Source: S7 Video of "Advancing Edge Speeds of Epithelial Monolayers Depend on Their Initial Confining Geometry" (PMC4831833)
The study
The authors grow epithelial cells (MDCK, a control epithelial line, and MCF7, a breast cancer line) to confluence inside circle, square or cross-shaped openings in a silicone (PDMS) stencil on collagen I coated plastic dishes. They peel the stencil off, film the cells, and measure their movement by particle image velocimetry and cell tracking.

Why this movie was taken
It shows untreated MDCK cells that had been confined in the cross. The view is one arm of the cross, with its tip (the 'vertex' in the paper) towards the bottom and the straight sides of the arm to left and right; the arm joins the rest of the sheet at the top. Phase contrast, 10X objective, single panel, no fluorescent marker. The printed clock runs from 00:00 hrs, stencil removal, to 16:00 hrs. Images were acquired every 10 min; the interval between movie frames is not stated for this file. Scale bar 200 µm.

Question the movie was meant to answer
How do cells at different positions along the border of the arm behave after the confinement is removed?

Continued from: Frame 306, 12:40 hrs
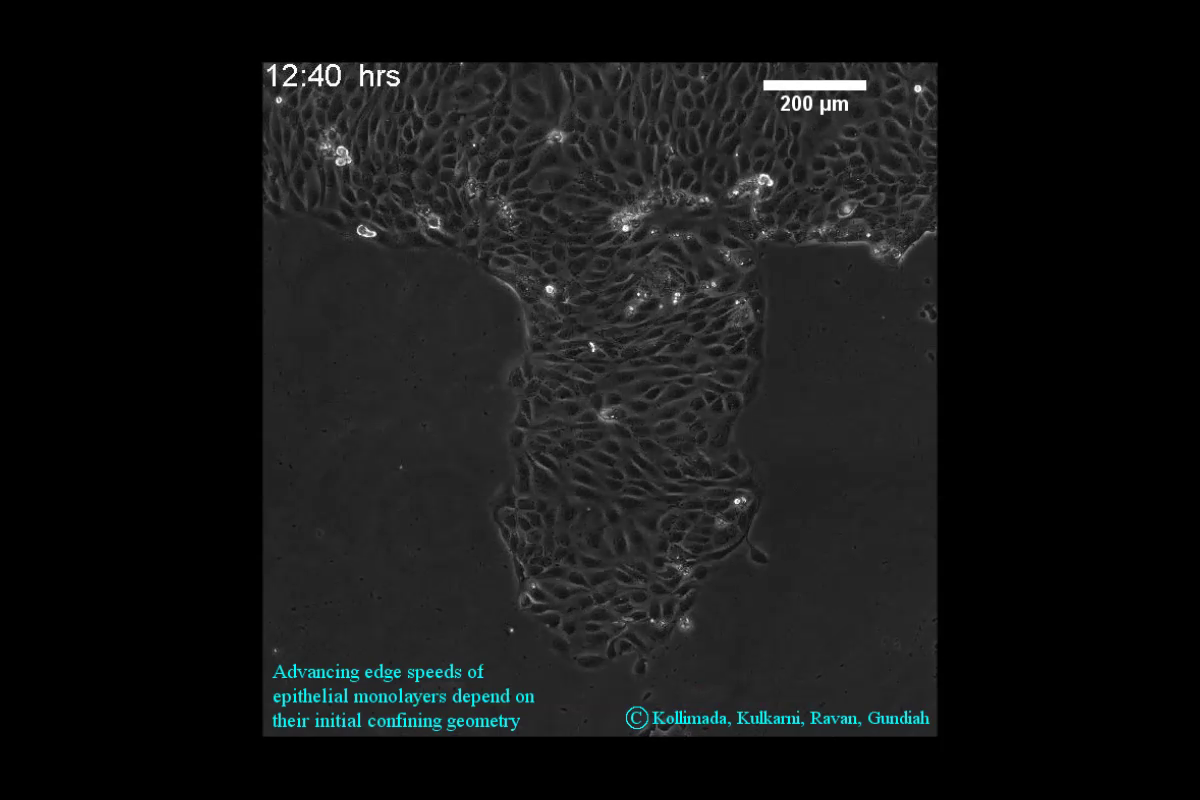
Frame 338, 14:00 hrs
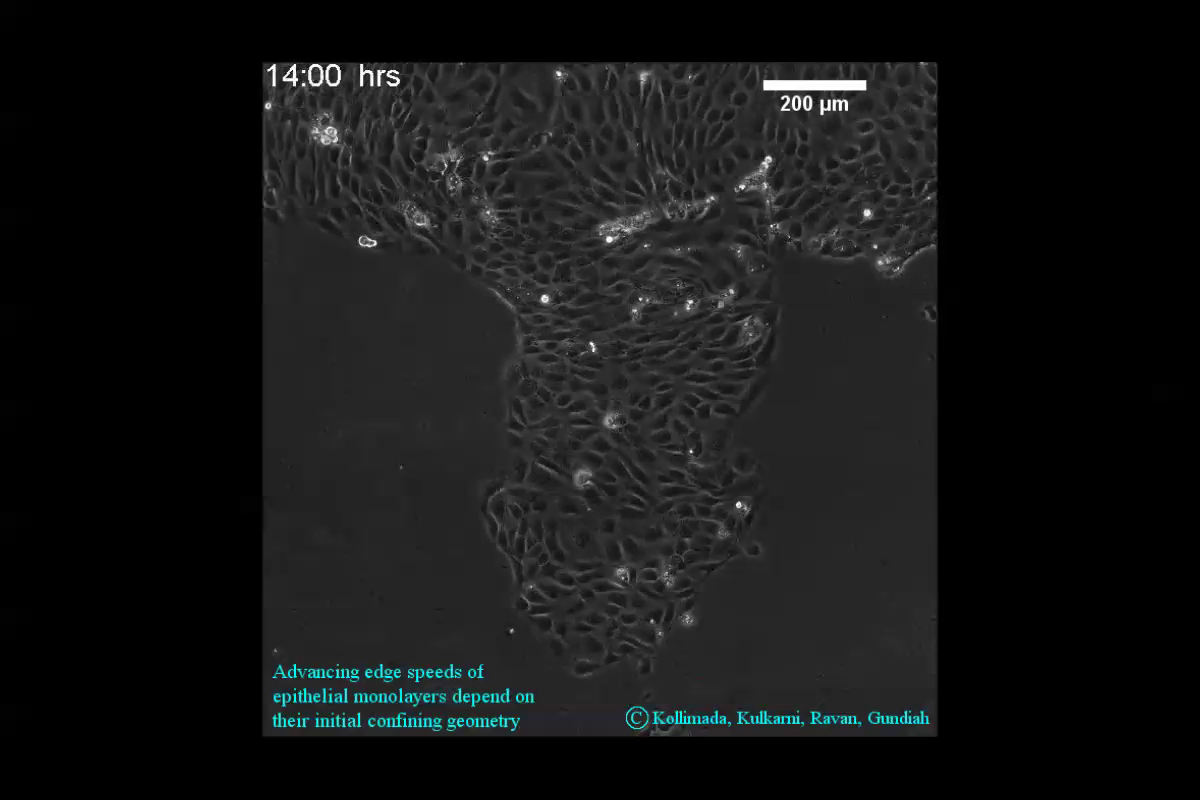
The sheet's motion is turning from outward to sideways. Border advance, which averaged roughly 8-12 µm/h earlier, falls to about 3 µm/h, yet cells near the border still move at about 15-18 µm/h, now mostly not outward. Loss of motility therefore does not explain the slowing. At the left corner, cells extend the oblique front by about 25-30 µm, against 15-20 µm for much of the border beside it; the right corner gains only about 25-30 µm, no more than its two borders, so neither needs extra cable pull.

Bodies behind the left corner drift about 35 µm mostly along the front, while the refractile clump farther left moves about 50 µm deeper into the sheet and the cells around it also turn inward. Followers therefore swirl rather than simply trail the border. At the arm's base, a granular band's ends separate, consistent with diverging flows.

The lower left lobe gains about 20 µm, the right hardly any and the apex about 15 µm, while the right mid-flank indentation persists. The stalked lower-right cell is drawn back against the border, so its contacts were stretched rather than lost. Newly refractile cells inside the lower arm could be dividing or dying.

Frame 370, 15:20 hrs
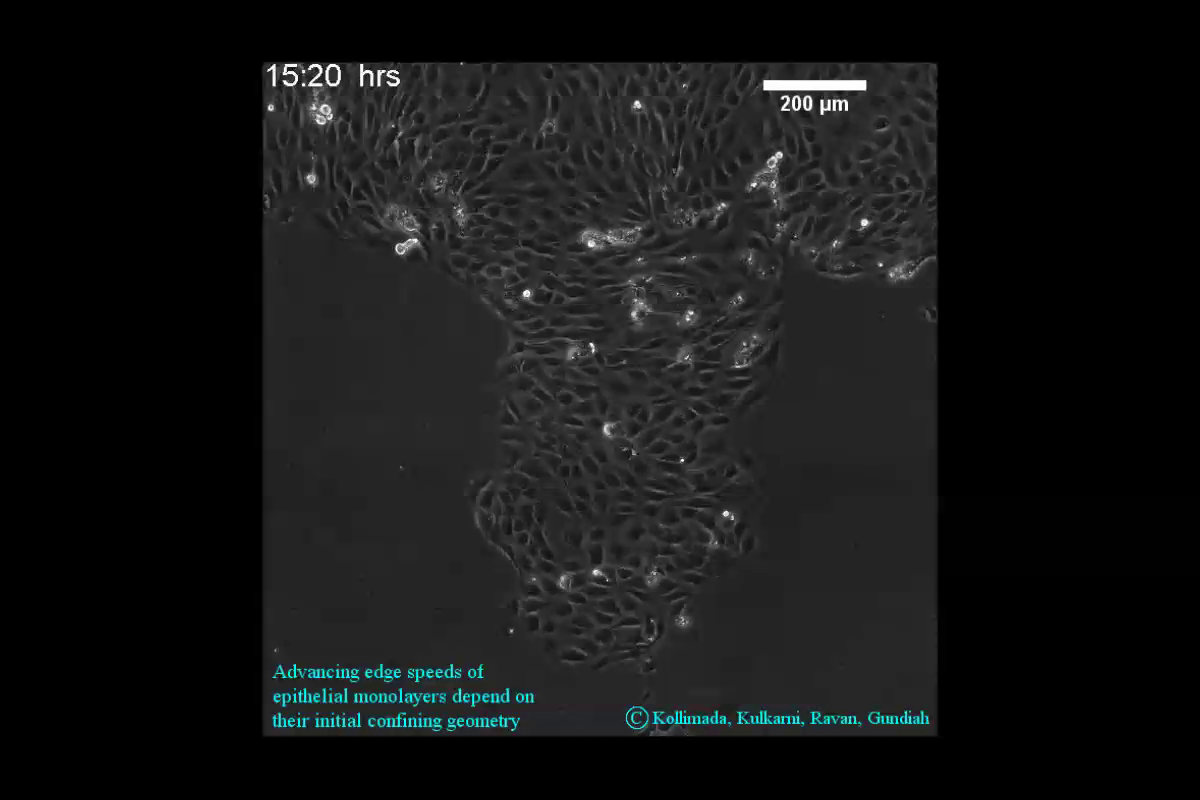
The lower arm's cells are now drifting together toward the left flank, rather than being drawn apart as they were higher up. Cells in both halves move left at roughly 8-12 µm/h, and refractile cells even near the right lobe shift about 25-50 µm left or obliquely left; the left lobe gains roughly 25 µm while the right lobe stops advancing and its lower side falls back slightly. The left border may be winning a junctional tug-of-war, though force is not visible. The apex makes no clear gain. Averaged over the whole border, advance has almost stopped, although the cells still move at about 15-20 µm/h.

At the arm's base the flow still diverges: the granular band splits, its left part moving about 35 µm left and its right end about 20 µm right. At the left corner, cells advance about 20-30 µm, but the far-left front stalls and in places retreats by up to 30 µm. Beside the right corner, the sheet front gains about 35 µm and the flank only 10-15 µm.

A border clump leaps about 70 µm along the left front after 14:40, far faster than the cells beneath, so it was loosely attached and a poor tracer. One refractile mid-arm cell vanishes by 14:40, suggesting brief mitotic rounding, or loss of a dying cell.

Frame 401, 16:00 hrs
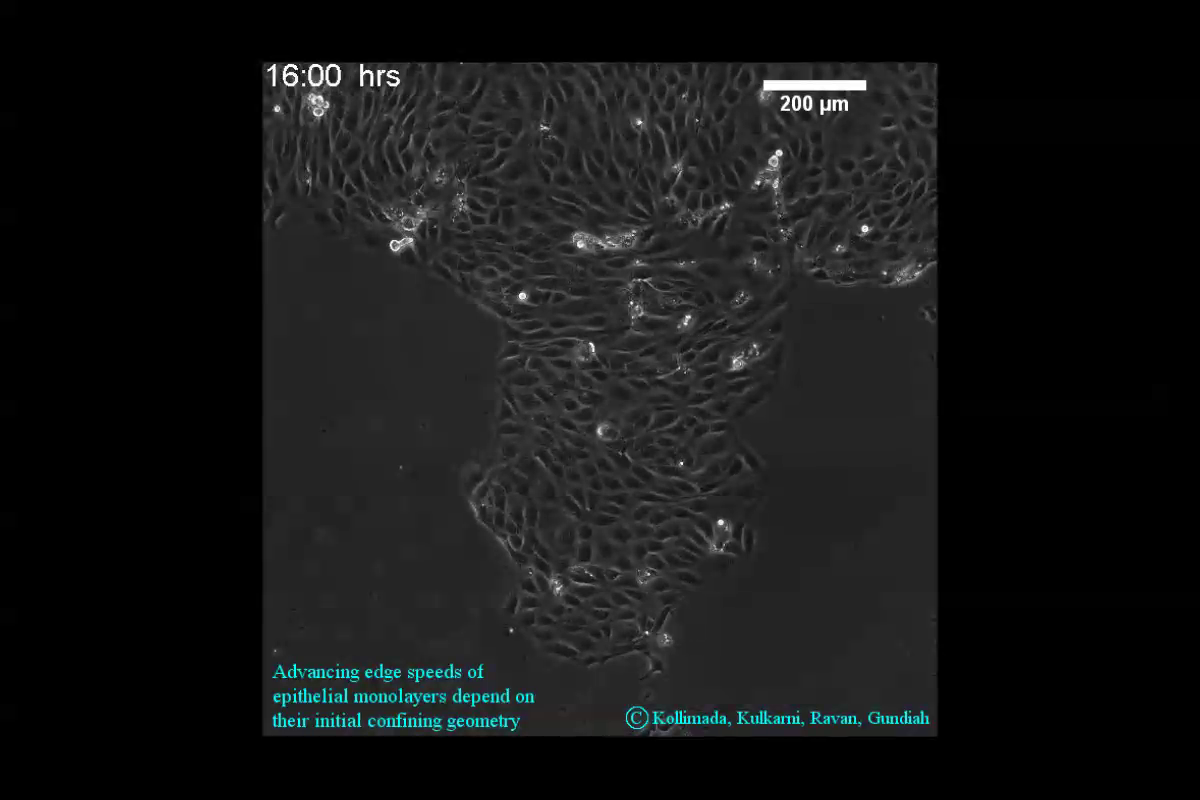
At 16 h the arm's cells are still moving, but largely sideways, while the tip cells seem to strain rather than advance. The apex makes no clear gain: its left border runs straight and taut-looking toward a cell projecting on a thin neck. A refractile clump carried on the right side of the tip shifts about 50 µm obliquely along the border, among thin, angular neighbours, suggesting weak cohesion and few followers; the formerly stalked cell higher up stays against the right lobe.

The left corner gains only 10-20 µm and the right somewhat more, while the granular band at the base keeps diverging. Lower-arm refractile cells still drift about 10-20 µm left, but upper right-lobe cells protrude outward slightly, so the left border is not winning everywhere. A far-left clump moves about 20 µm deeper into the sheet, so swirling continues.

Across the movie, the flanks moved out by roughly 190 µm on average, within about 135-260 µm, and the corners further, against about 100 µm over most of the apex and 125 µm at its projecting cell. Position therefore matters, partly through geometry and probably through follower supply and border tension, neither measured here.

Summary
The sheet is an epithelium in which crowded cells, joined to their neighbours, gain room when the stencil is peeled off. Such sheets generally advance when border cells extend lamellipodia and pull on followers through E-cadherin junctions; neither the molecules nor the forces are visible here.

The border cells hardly move for about 40 min, then form patchy lobes by 01:20-02:40. From 04:40 they push both flanks outward along nearly the whole arm, while many arm cells elongate crosswise. Spreading probably supplies much of the early cover, but from 04:40 to 12:40 a fixed stretch of mid-arm more than doubles in area while its cells enlarge only about a quarter (approximate counts), so inflow or division must add cells. The left concave corner surges by 06:00, and the right follows at about 08:00-08:40. The tip cells speed up briefly at 10:00, then lag again. After 12:00 the sheet changes behaviour: border advance falls from about 8-14 to roughly 3 µm/h, yet cells near the border still move at 15-20 µm/h, increasingly sideways. Cells swirl in the main sheet, diverge at the arm's base and drift left in the lower arm. By 16:00 the arm has widened from about 110 µm to roughly 435-565 µm but lengthened little at its tip.

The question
Border cells behave differently by position. Comparing 00:00 with 16:00, the concave corners advance furthest, roughly 380-410 µm diagonally (about 25 µm/h). The sheet fronts gain about 170-310 µm and the flanks mostly 135-260 µm. The apex gains only about 100 µm, or 125 µm at one projecting cell. Frames at 06:00, 10:00 and 12:40 show the order developing. The same ranking is known from MDCK gaps made with PDMS stencils, where concave tissue edges advance fastest and protruding ones slowest, because a contractile cable helps the first and pulls back the second (PMC4510701).

The movie answers this clearly for net displacement in this arm, but only partly overall. It shows one arm, speeds vary locally and over time, and corners gain geometrically from two advancing borders. It cannot show why the tip lags; few followers, sideways pulling and border tension remain candidates. In the companion blebbistatin-treated MDCK arm the borders widen by only about 30 µm in 16 h, so contractility probably matters along flanks too, although that arm is less regular from the start.

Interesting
1. Cells flow from the sheet into the arm. From about 06:40 the tissue at the base moves tipward at roughly 8-20 µm/h, and the left part of a granular band there shifts about 145 µm tipward by 16:00, more than the apex advances, so upper-arm tissue may shorten lengthwise as it widens. I am fairly confident of the flow, less of the shortening. Nuclear tracking would separate inflow, rearrangement and division.

2. The left corner outran simple geometry. Its borders predict roughly 300 µm, but its cells moved about 380 µm and formed an arc; the right corner fits geometry. An actin cable might have helped, or crawling alone. I am fairly sure of the excess, unsure of the cause. Live actin and myosin imaging with local laser cuts would test it.

3. Stalked cells appear near the tip by 11:20-12:40, and the lower-right one is later drawn back. Contacts there may be stretched but resilient. I am fairly sure of the shapes, less of the cause. E-cadherin imaging and traction microscopy would help.

